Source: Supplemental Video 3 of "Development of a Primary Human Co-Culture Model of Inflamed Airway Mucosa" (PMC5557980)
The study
The authors grow airway epithelium from primary human airway basal cells at an air-liquid interface on the underside of a transwell filter with 3 µm pores, add human blood neutrophils, and image the co-culture live with micro-optical coherence tomography (µOCT).

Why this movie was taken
It is the three-dimensional view of the test with an imposed chemoattractant. Neutrophils are placed in the basolateral (upper) compartment and fMLP (100 nM) in the apical (lower) compartment; there is no infection. µOCT is label-free: grey level reports reflected light, not a marker, so cell types are not colour-coded. It images from below through the transparent bottom of a holder, with the transwell about 100 µm above the glass. Single rendered view, without labels, clock or scale bar. Resolution is about 2 µm laterally and 1 µm axially. The methods give one volume every 10 min for two hours from neutrophil addition; individual frame times are not printed.

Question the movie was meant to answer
With fMLP on the apical side, do neutrophils cross the epithelium, and if so when, where and in what manner?

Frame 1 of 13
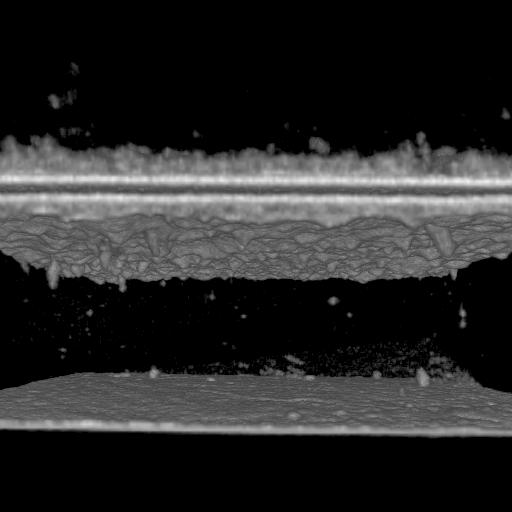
The model is a human airway wall hung upside down: differentiated epithelium grown from basal cells is anchored beneath a porous filter, its apical surface facing down into fluid above the glass. Neutrophils sit in the basolateral compartment above, standing in for cells that have left the blood. They sense fMLP, a bacterial-type formyl peptide, through the G-protein-coupled receptor FPR1, which polarises their actin and drives crawling up the gradient. To reach the source they must squeeze through 3 µm pores, then pass between epithelial cells, in other work by CD11b/CD18-dependent adhesion and transient opening of junctions. With no infection, the imposed gradient is the main cue being tested.

At this first volume, most visible neutrophils have probably settled, since a lumpy layer with rounded clumps lies on the filter, whose two faces reflect as parallel lines; a few bodies are still suspended above it. The epithelium beneath is a continuous, uneven sheet with no obvious gap. The apical fluid holds a handful of small bodies, probably shed fragments or debris, and only a few cell-sized bodies lie on the glass. A few tongues hang from the apical surface; they could be mucus, shedding epithelial cells or the first neutrophils emerging, and without labels one frame cannot decide. Crossing on any large scale has not happened yet, so this serves as the baseline.

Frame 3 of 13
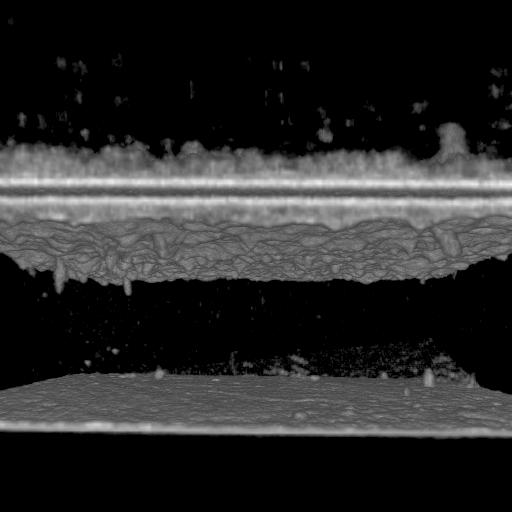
The neutrophils are still gathering and rearranging on the basolateral side, and the system remains in a lag before any visible crossing. The layer on the filter rises by about a tenth and a tall clump, roughly twice its usual height, appears where only small lumps stood. It is probably a neutrophil aggregate, either landed as a clump or built by cells sticking together. More bodies now hang in the fluid above, so cells are still arriving from suspension. The elapsed time is 10 to 20 minutes at the stated rate, because the intervening frame only repeats the first volume.

The epithelium keeps its folds and shows no gap. Its two most prominent apical tongues persist in place, which favours mucus or epithelial projections over neutrophils emerging, since crawling cells would probably have moved on. The apical fluid has gained no cells; most of the small bodies it held have gone, and the same few bodies sit on the glass. Neutrophils may already be entering pores or the epithelium as fMLP diffuses up to them, but unlabelled cells inside the tissue cannot be distinguished here.

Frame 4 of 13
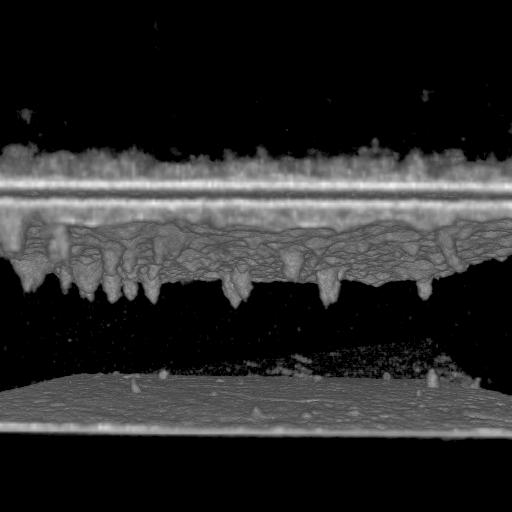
Neutrophils are now most likely breaking through the epithelium in groups. Within one interval, about 10 minutes at the stated rate, the apical surface goes from a few slender tongues to a dozen or so broad, tapering protrusions. Many are wider than a single neutrophil should be, suggesting several cells leaving through the same site. They crowd into one region while neighbouring epithelium stays smooth, so crossing is patchy although fMLP bathes the whole surface. Probably the first cells loosen junctions at permissive spots and others follow, perhaps drawn by LTB4, which neutrophils release to recruit one another elsewhere. Mucus secretion could also make projections, but this sudden onset after a lag fits migration better.

The basolateral fluid has largely emptied and the tall clump is gone, consistent with settling or dispersal as well as entry. Most protrusions remain attached, with only one or two new bodies on the glass. My reading of the early tongues as mucus or epithelium now looks weaker; some may have been the first exit sites.

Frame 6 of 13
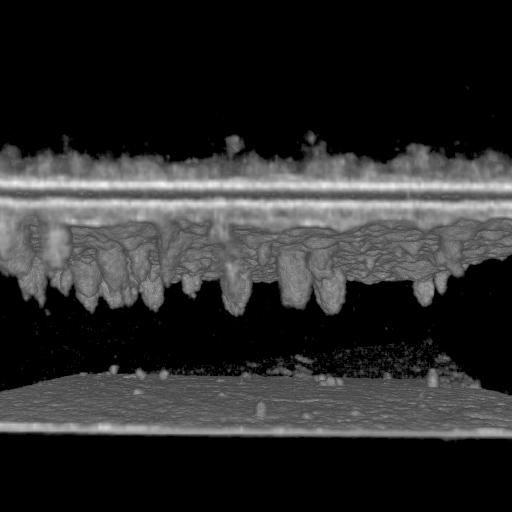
Neutrophils are probably still crossing, mostly by feeding sites already open. The intervening frame only repeats the previous volume, so this step covers 10 to 20 minutes at the stated rate. Several protrusions stay where they were but become thicker and blunter, and a short column in the middle of the sheet swells into a broad, hanging mass; the outline hanging below the sheet nearly triples in area. Only a few small new ones appear, while the epithelium between sites stays smooth. This favours local, reused routes, perhaps where the first cells loosened junctions, over a general breakdown of the barrier.

The emerged cells seem to pile up rather than leave: the masses remain attached, and only a few more bodies reach the glass. What holds them is not shown. Adhesion of CD11b/CD18, an integrin that fMLP activates, to apical ICAM-1 is one candidate, but in an intestinal co-culture, blocking CD18 made emerged clusters stay attached longer (PMC5377939), so that grip alone is a poor explanation. Other contacts between neutrophils, or trapping in mucus, could do it. Such retention means that a stationary protrusion can still be neutrophils, so my frame 3 argument from persistence was weak. A layer remains on the basolateral side at similar height, so the supply is probably not exhausted.

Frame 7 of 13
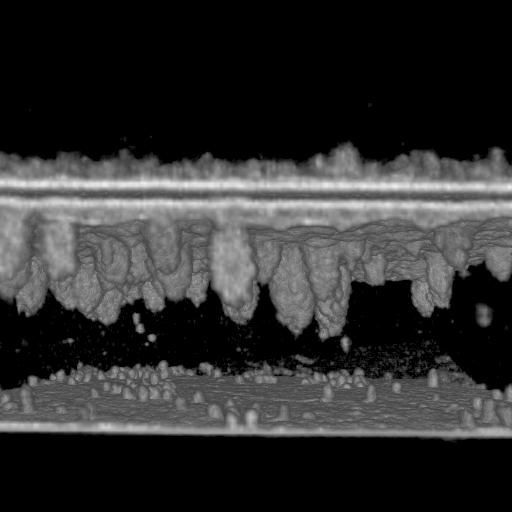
Neutrophils are now completing the crossing and coming free into the apical fluid. Within one interval, about 10 minutes at the stated rate, the sparse bodies on the glass become dozens of similar, cell-sized ones, and several more hang in the fluid, one just below a protrusion's tip. Their uniform size and sudden number fit single neutrophils dropping off the clusters better than shed epithelium, and the sheet shows no visible gap.

The attached masses nevertheless grow longer and broader, and some new ones appear, including on the previously sparse side, so arrival probably still outpaces release. Clusters may shed cells once they outgrow their adhesion. Because apical fMLP surrounds emerged cells, it gives them little direction onward, and gravity probably carries them down. In intestinal epithelium, apical CD55 helps neutrophils let go; whether it acts here is unknown.

The retention I described at frame 6 was therefore temporary for many cells. A basolateral layer still remains.

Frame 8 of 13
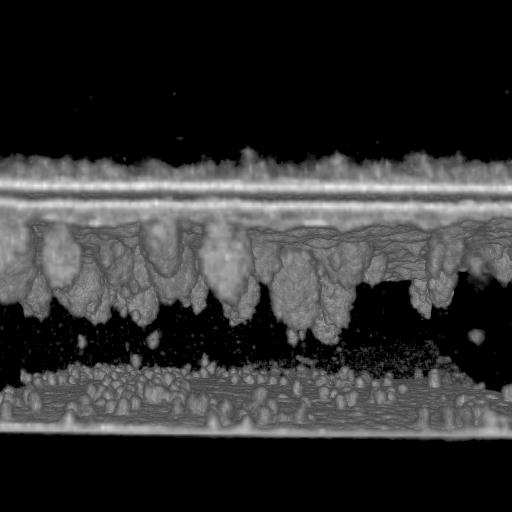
Neutrophils keep passing through the established sites and dropping off, so crossing now looks like a steady flow. Over about 10 minutes, cell-sized bodies on the glass become clearly denser, especially beneath the most crowded protrusions, as expected if released cells mainly fall straight down. A free neutrophil should sink through this gap within a minute or so, so the several bodies hanging below the tips probably detached just before they were imaged, unless mucus strands tether them.

The attached masses gain width more than length: neighbours in the middle of the sheet press together, and their ends become knobbly with cell-sized lumps. That texture favours packed neutrophils over plain mucus. Length has nearly levelled off, perhaps because tip cells let go about as fast as new ones push in behind.

The basolateral layer persists, with its tallest mound slightly lower, so supply probably continues. Smooth epithelium still separates the exit sites toward the sparser side, arguing against general barrier collapse.

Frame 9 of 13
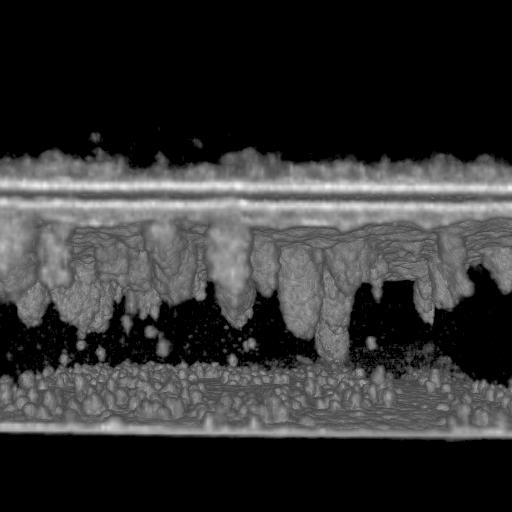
Release from the clusters now seems to be catching up with arrival, and at some sites overtaking it. About twice as many bodies are caught in the apical fluid, mostly below the crowded protrusions. If untethered cells sink within a minute or so, that count samples the current release rate, although one snapshot is a small sample. One body sits just under a narrowed tip and two others touch, suggesting that neutrophils shed singly or in small clumps as the weight of the hanging mass, or weakening adhesion, frees the outermost cells. The glass carries a denser layer of cells.

Sites no longer behave alike. Several masses become narrower or end in ragged fingers, while one column in the middle of the sheet lengthens almost to the glass and a slender new protrusion appears on the sparser side. My frame 8 suggestion that length had levelled off therefore does not hold for every site. Local supply probably sets each balance; the basolateral layer shifts its mounds but is not visibly exhausted, and the epithelium between sites shows no gap.

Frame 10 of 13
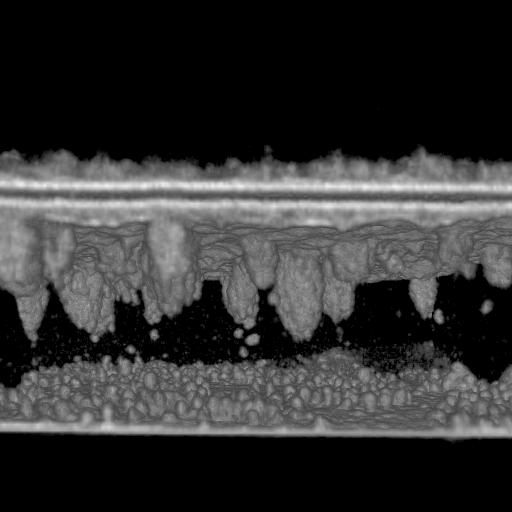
Neutrophil clusters now appear to break away in bulk as well as shedding single cells. Within about 10 minutes, the column that nearly reached the glass has lost its lower part, and a large mass on the sparser side has shrunk to a stub. Beneath each lies a new, broad mound many cells wide, as expected if cohesive clumps fell straight down, although the drops fell between volumes. Another mass near the front of the imaged volume is also gone, exposing fairly smooth epithelium with no visible hole. The cells probably hold each other more firmly than the surface holds them, so a growing cluster's weight eventually tears it loose; proteolytic loss of adhesion could contribute. My frame 9 picture of single-cell and small-clump shedding was therefore incomplete.

Crossing has probably not stopped: one neighbouring mass has thickened, and bodies still hang below several tips over an increasingly crowded glass. The total hanging outline nevertheless shrinks for the first time since the masses emerged, so release now exceeds arrival overall. The basolateral layer becomes more even without losing average height, which gives no sign of a falling supply in this interval.

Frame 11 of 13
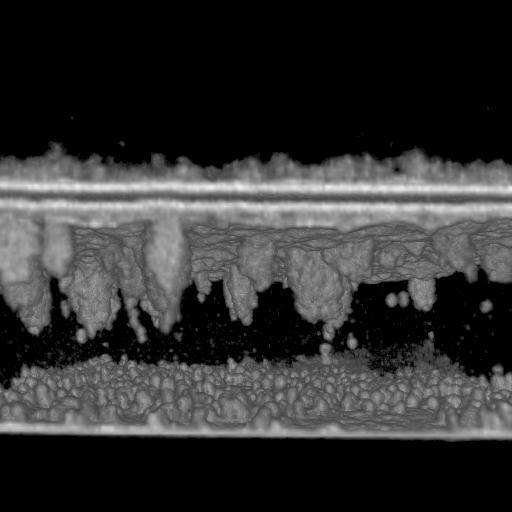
Neutrophils are still crossing and dropping off, with neither process clearly winning: the hanging outline grows on the crowded side but shrinks in the middle of the sheet. In the middle, the longest mass has retracted at its tip and merged with its neighbour into a shorter, broader one, probably after losing its outer cells. A string of cell-sized bodies now trails below it almost to the glass. Another site sends out a thin, beaded strand, and the column beside it has narrowed to a point. Such chains suggest that departing neutrophils stay briefly linked, by adhesion to one another or by mucus, before separating. One body at the edge of the sparser side hangs almost exactly where one hung in the previous volume; it may be tethered rather than falling, so free-body counts are only a rough guide to release. A small, knobbly protrusion has emerged from epithelium that looked clear, so new exits can still open.

On the glass, the steepest mound on the sparser side has flattened into the surrounding cell layer. Neutrophils there probably crawl apart, since uniform fMLP stimulates movement without direction, though passive slumping could look similar. The basolateral layer keeps its height. The epithelium between exits remains continuous at this resolution.

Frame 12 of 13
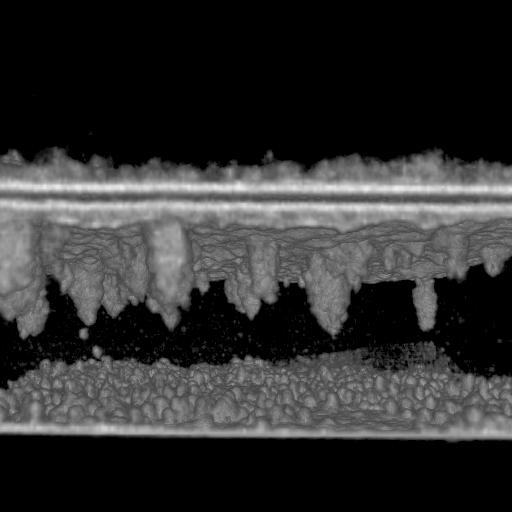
Neutrophil clusters are now losing cells overall, and release itself may be slowing. Most masses are narrower or shorter: the broad one in the middle of the sheet has become a tapered cone, one near the front has largely receded, and those at the far edge of the sparser side have shrunk. Only two free bodies remain in the apical fluid, against about eight before; that suggests a lower release rate, though the sample is small. The string and beaded strand are gone, supporting brief links between departing cells, although the strand could also have retracted.

One protrusion on the sparser side lengthens markedly but thins, so stretching under its own weight may explain part of its growth, along with new arrivals.

The basolateral layer is scarcely changed, so arrival is probably not limited by cell number. fMLP leaking upward may be weakening the gradient, or receptors may be desensitising; neither is visible. The epithelium still shows no gap, even where masses have receded.

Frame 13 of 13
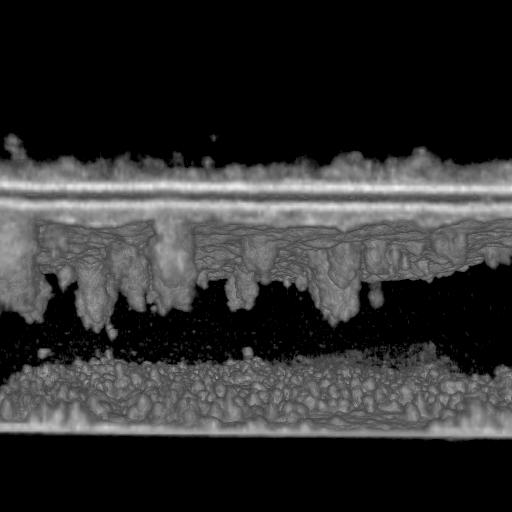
Neutrophil clusters keep losing more cells than they gain, so the system ends in decline with some turnover rather than at a finish. The outline hanging below the sheet shrinks by about another fifth, on the crowded and sparser sides alike. The protrusion that had lengthened and thinned is gone, leaving continuous epithelium, which fits stretching followed by detachment, though the break fell between volumes. Nearby, a new knob hangs by a narrow neck, probably a small clump close to release. The cone in the middle of the sheet has become broader and blunter as a neighbouring lobe merges with it, and a mass on the crowded side has thickened, so cells are probably still arriving at some sites, while several other tips have shortened. Only two or three bodies are clearly free in the fluid, mostly just above the cell layer on the glass, and one or two more touch a tip; that is about as sparse as in frame 12, so slower release remains plausible.

The basolateral layer persists, so cells remain available to cross. Overall, neutrophils probably crossed toward fMLP after a lag, in clusters through discrete, often reused sites, then dropped singly or in clumps onto the glass. No lasting gap is visible, but imaging at this resolution cannot show whether junctions resealed.

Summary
Neutrophils sense apical fMLP through FPR1, and to reach it they must squeeze through the filter pores and then between epithelial cells. Times assume frame 1 is near neutrophil addition and volumes are 10 minutes apart; they are given as ranges because frames 2 and 5 only repeat the volume before them and may or may not stand for elapsed time. At first (frames 1–3, to 10–20 minutes), cells gathered basolaterally and the apical surface changed little. By 20–30 minutes (frame 4), a dozen or so protrusions, most likely neutrophil groups, had emerged in patches. Many of these sites thickened by 30–50 minutes (frame 6), probably because followers reused routes opened by the first cells and stuck together after exit. From 40–60 minutes (frame 7), cell-sized bodies appeared in the fluid and accumulated on the glass. The hanging masses peaked at frame 9. By 70–90 minutes (frame 10), some had shrunk or vanished, with new mounds beneath two of them, which suggests bulk detachment. From then to 100–120 minutes (frame 13), clusters merged, shortened or disappeared while a few new knobs formed; the hanging outline ended at about half its peak area and a crowded cell layer covered the glass. The basolateral layer lost roughly a fifth of its height over the movie but persisted, and the epithelium showed no visible gap.

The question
The movie answers this partly. Neutrophils very probably cross: clusters appear by frame 4 (20–30 minutes), and many cell-sized bodies reach the glass from frame 7 (40–60 minutes), becoming crowded by frames 11–13. Crossing is patchy, through discrete and often reused sites with smooth epithelium between them, and looks collective, with cells later released singly, in chains or in clumps. Order, place and general manner are fairly clear; absolute timing is uncertain by 10–20 minutes. Cell identity is inferred without labels, though the study's two-dimensional fMLP movie shows similar protrusions as packed, cell-sized bodies that drop off. Passage through the epithelium itself is not resolved, and 10-minute gaps hide individual exits. With no fMLP-free comparison here, the movie alone cannot show that fMLP caused the crossing; in a similar intestinal co-culture, migration without fMLP was negligible (PMC5377939).

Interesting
First, exit sites are discrete and reused although fMLP bathes the whole surface. The same patchy clusters form across an intestinal epithelium (PMC5377939). Permissive junctions may exist beforehand, or pioneers may recruit followers, perhaps through LTB4, which migrated neutrophils release in infected airway co-cultures (PMC5557605). In the two-dimensional fMLP movie, basolateral clumps sit above both main exits and shrink as those exits grow, so grouping may begin before crossing. I am fairly confident of the pattern but not the cause. Imaging labelled junctions and neutrophils, with LTB4 receptor blockade or a second wave of differently labelled neutrophils, would separate these.

Second, emerged cells hang as cohesive masses before falling. Simple CD18 adhesion is a doubtful explanation, because neutrophils pre-treated with anti-CD18 stayed clustered and attached longer in the intestinal model (PMC5377939). Other contacts between cells or mucus could hold them, and in an airway such clumps might influence clearance. Retention is clear; the mechanism is a guess. Blocking CD18 or ICAM-1 only after emergence, removing mucus, or inverting the chamber to test gravity would help.

Third, most of the modest fall in the basolateral layer comes by frame 8, after which it lowers little while clusters shrink. Many remaining neutrophils may be unresponsive, desensitised or waiting for open sites. My confidence is low, because the layer's height is a poor cell count. Tracking labelled cells, measuring surface FPR1, and returning the non-crossers to fresh epithelium would test this.

